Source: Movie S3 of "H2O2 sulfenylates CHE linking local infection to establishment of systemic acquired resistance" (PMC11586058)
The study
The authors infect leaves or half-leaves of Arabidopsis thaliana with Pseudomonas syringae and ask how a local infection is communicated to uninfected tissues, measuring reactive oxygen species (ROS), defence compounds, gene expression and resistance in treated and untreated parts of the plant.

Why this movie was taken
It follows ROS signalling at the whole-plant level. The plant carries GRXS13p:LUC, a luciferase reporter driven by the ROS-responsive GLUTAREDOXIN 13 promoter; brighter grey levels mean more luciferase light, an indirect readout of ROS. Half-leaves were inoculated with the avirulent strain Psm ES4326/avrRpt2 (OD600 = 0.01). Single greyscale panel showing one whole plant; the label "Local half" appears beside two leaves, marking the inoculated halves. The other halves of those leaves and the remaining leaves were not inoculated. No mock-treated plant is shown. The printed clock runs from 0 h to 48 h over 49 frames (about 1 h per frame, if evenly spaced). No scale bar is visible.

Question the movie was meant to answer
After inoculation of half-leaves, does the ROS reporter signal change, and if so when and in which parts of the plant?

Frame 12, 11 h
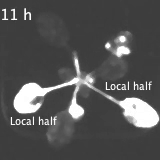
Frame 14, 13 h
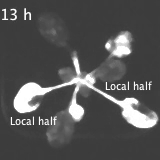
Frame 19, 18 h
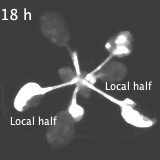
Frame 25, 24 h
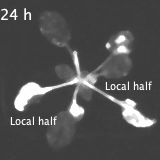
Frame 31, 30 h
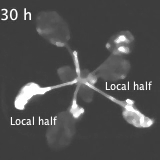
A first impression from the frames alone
Whole-plant brightness steps may recur about every 12 h, including one at the time of the apparent distant response. Notes record shared steps near 23-24 h, 36 h and 47-48 h. Between 11 and 12 h the faint untreated blades, the left young blade and the halo around the speckled leaf's foci also look brighter together. Steps near 12, 24, 36 and 48 h would suggest a half-day schedule, such as light/dark transitions, clock-gated luciferase or substrate, or detection. If so, part of the weak distant-blade gain at 12-13 h, which could be read as systemic signalling, is common to the whole plant. The steps are visible; the 12 h spacing and the cause are inference.

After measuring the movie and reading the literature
Plant defence glow steps near dusk and dawn
In four infected Arabidopsis plants filmed in two runs, a glow that reports reactive oxygen changes in most organs within the same hour about every 12 hours, so part of the sudden brightening of distant leaves at 11-13 h may reflect day-night timing, although no uninfected plant was filmed to prove it.

No uninfected or constitutive-luciferase plant was filmed, and no light log is given. What follows shows timing; its cause is inferred.

The plants were kept in 12 h light and 12 h dark. The movie is used to say when a signal reaches untouched leaves. If the reporter also answers dusk and dawn, part of that timing belongs to the day.

The shared steps are there. In S3 all seven organs rise at 12, 23, 36 and 47 h, and all fall at 24 and 48 h. Labels stay constant and the larger background jumps fall at other hours, though background slips by about one level at 23 and 24 h. The gains differ, from 5% to 44% at 12 h, so this is not one common factor. Evenings show a step up, mornings a one-frame peak and a loss: a daily cycle with two marks.

The other reporter movies agree, with exceptions. Counting four plants, 23 of 24 organs rise at the first evening mark, 21 of 24 at the first morning peak, 23 of 24 at the second evening and 24 of 24 at the second morning. S4 alone misses significance (p 0.057), and large steps also occur off schedule, as in S5 at 29 and 33 h. The four plants are only two runs, since backgrounds are shared.

The second run used the virulent strain, whose local response begins about four hours later. Its steps match the first run at one hour (r 0.52, p 0.008 within six hours' lag, 0.032 within twelve), not at four (r -0.07). The match holds after removing any mark. A lag of minus ten hours is nearly as good, as a half-day pattern allows, so the exact offset is not secure. Infection progress alone fits poorly; a day schedule fits better, at about 70%.

How much of the 11-13 h brightening is schedule cannot be stated. In S3 and S4 most distal blades rise far more on day 1 than on day 2, pointing to an infection part; in S5 the order is reversed. Mock H2O2 in Fig. 4B and Fig. S7 shows no rise at 12 h, against a bulk ROS rise at dusk. That leaves promoter gating or luciferase chemistry, undecided.

Light-locked luciferase changes are known, and defence output stronger near dusk is known. What remains new is small: these movies carry such steps, unmentioned, at an hour that matters for reading arrival times.

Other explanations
1) Systemic signal arriving at 11-13 h, later steps unrelated: about 20% as sole cause. For: day-1 rise in distal S3/S4 blades is 2-20 times the day-2 rise in 4 of 6 blades; H2O2 and SA exceed mock (Fig. 4B, Fig. 1E). Against: recurrence at both mornings and second evening; 1 h not 4 h shift. As contributor to the 12 h rise: likely.
2) Detection or display scaling: about 5%. Against: flat labels, unequal organ changes, main background jumps (S3 21, 43 h) at other hours. For: small background slips at 23 and 24 h in S3 and the 36 h jump in S5/S6.
3) Delayed chlorophyll fluorescence: about 5% as sole cause. For: such cameras detect it; another lab waits 200 s for decay, the source states no wait. Against: it should appear in light-period frames, but evening steps go up and morning ends in a drop. Could still add to the one-frame morning peak; untested.
4) Inside the schedule-locked class: real ROS/promoter gating against a luciferin, oxygen or temperature effect on luciferase. Not separable here. PMC5117186 finds luciferin supply alters apparent rhythms and argues ATP is not limiting (mammalian cells).
5) Leaf movement: S3 top-blade area 1025>1029 px at 35>36 h while its mean goes 32.3>37.3, so not the cause there; only that leaf and step were judged.

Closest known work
Nearest: PMC3585450 (opened): rice promoter:LUC in 12:12 changes quickly after light onset and, for one promoter, after dark onset. Same: abrupt light-locked luciferase changes. Differs: rice, other promoters, low in dark, no infection. 
PMC4682440 (opened): Arabidopsis promoter:LUC, hourly in light/dark, about 24 h oscillation; no infection. 
PMC12449264 (opened): SA-induced PR1 stronger in subjective night/dusk; constant light, qPCR. 
PMC7028143 (opened): dark-induced calcium rises gated to expected dusk. 
PMC6530173 (opened): delayed fluorescence on luciferase-type cameras. 
PMC5117186 (opened): luciferin supply affects apparent rhythms. 
PMC11586058 (source, opened). 
PMC3675028 appeared in a search, not opened. 
Left as new: only that these four systemic-resistance reporter movies carry shared near-12 h steps, one falling where distal rise is seen. Search is limited to ten open-literature queries; no direct paper on basal daily rhythm of GRXS13 was found.

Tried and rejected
One multiplicative factor (+5% to +44% at 12 h). Four identical half-day steps (evening and morning forms differ). Camera gain as main cause in S3. Four movies as four replicates (two runs). A fixed share of the 11-13 h rise due to schedule: given up, day-1/day-2 ratios disagree among plants and reverse in S5. 'Night bright, day dim' as a rule: given up (6 of 12 blades higher by day 2). S6 label box in a check lay on leaf and is unused. A check failed on import.

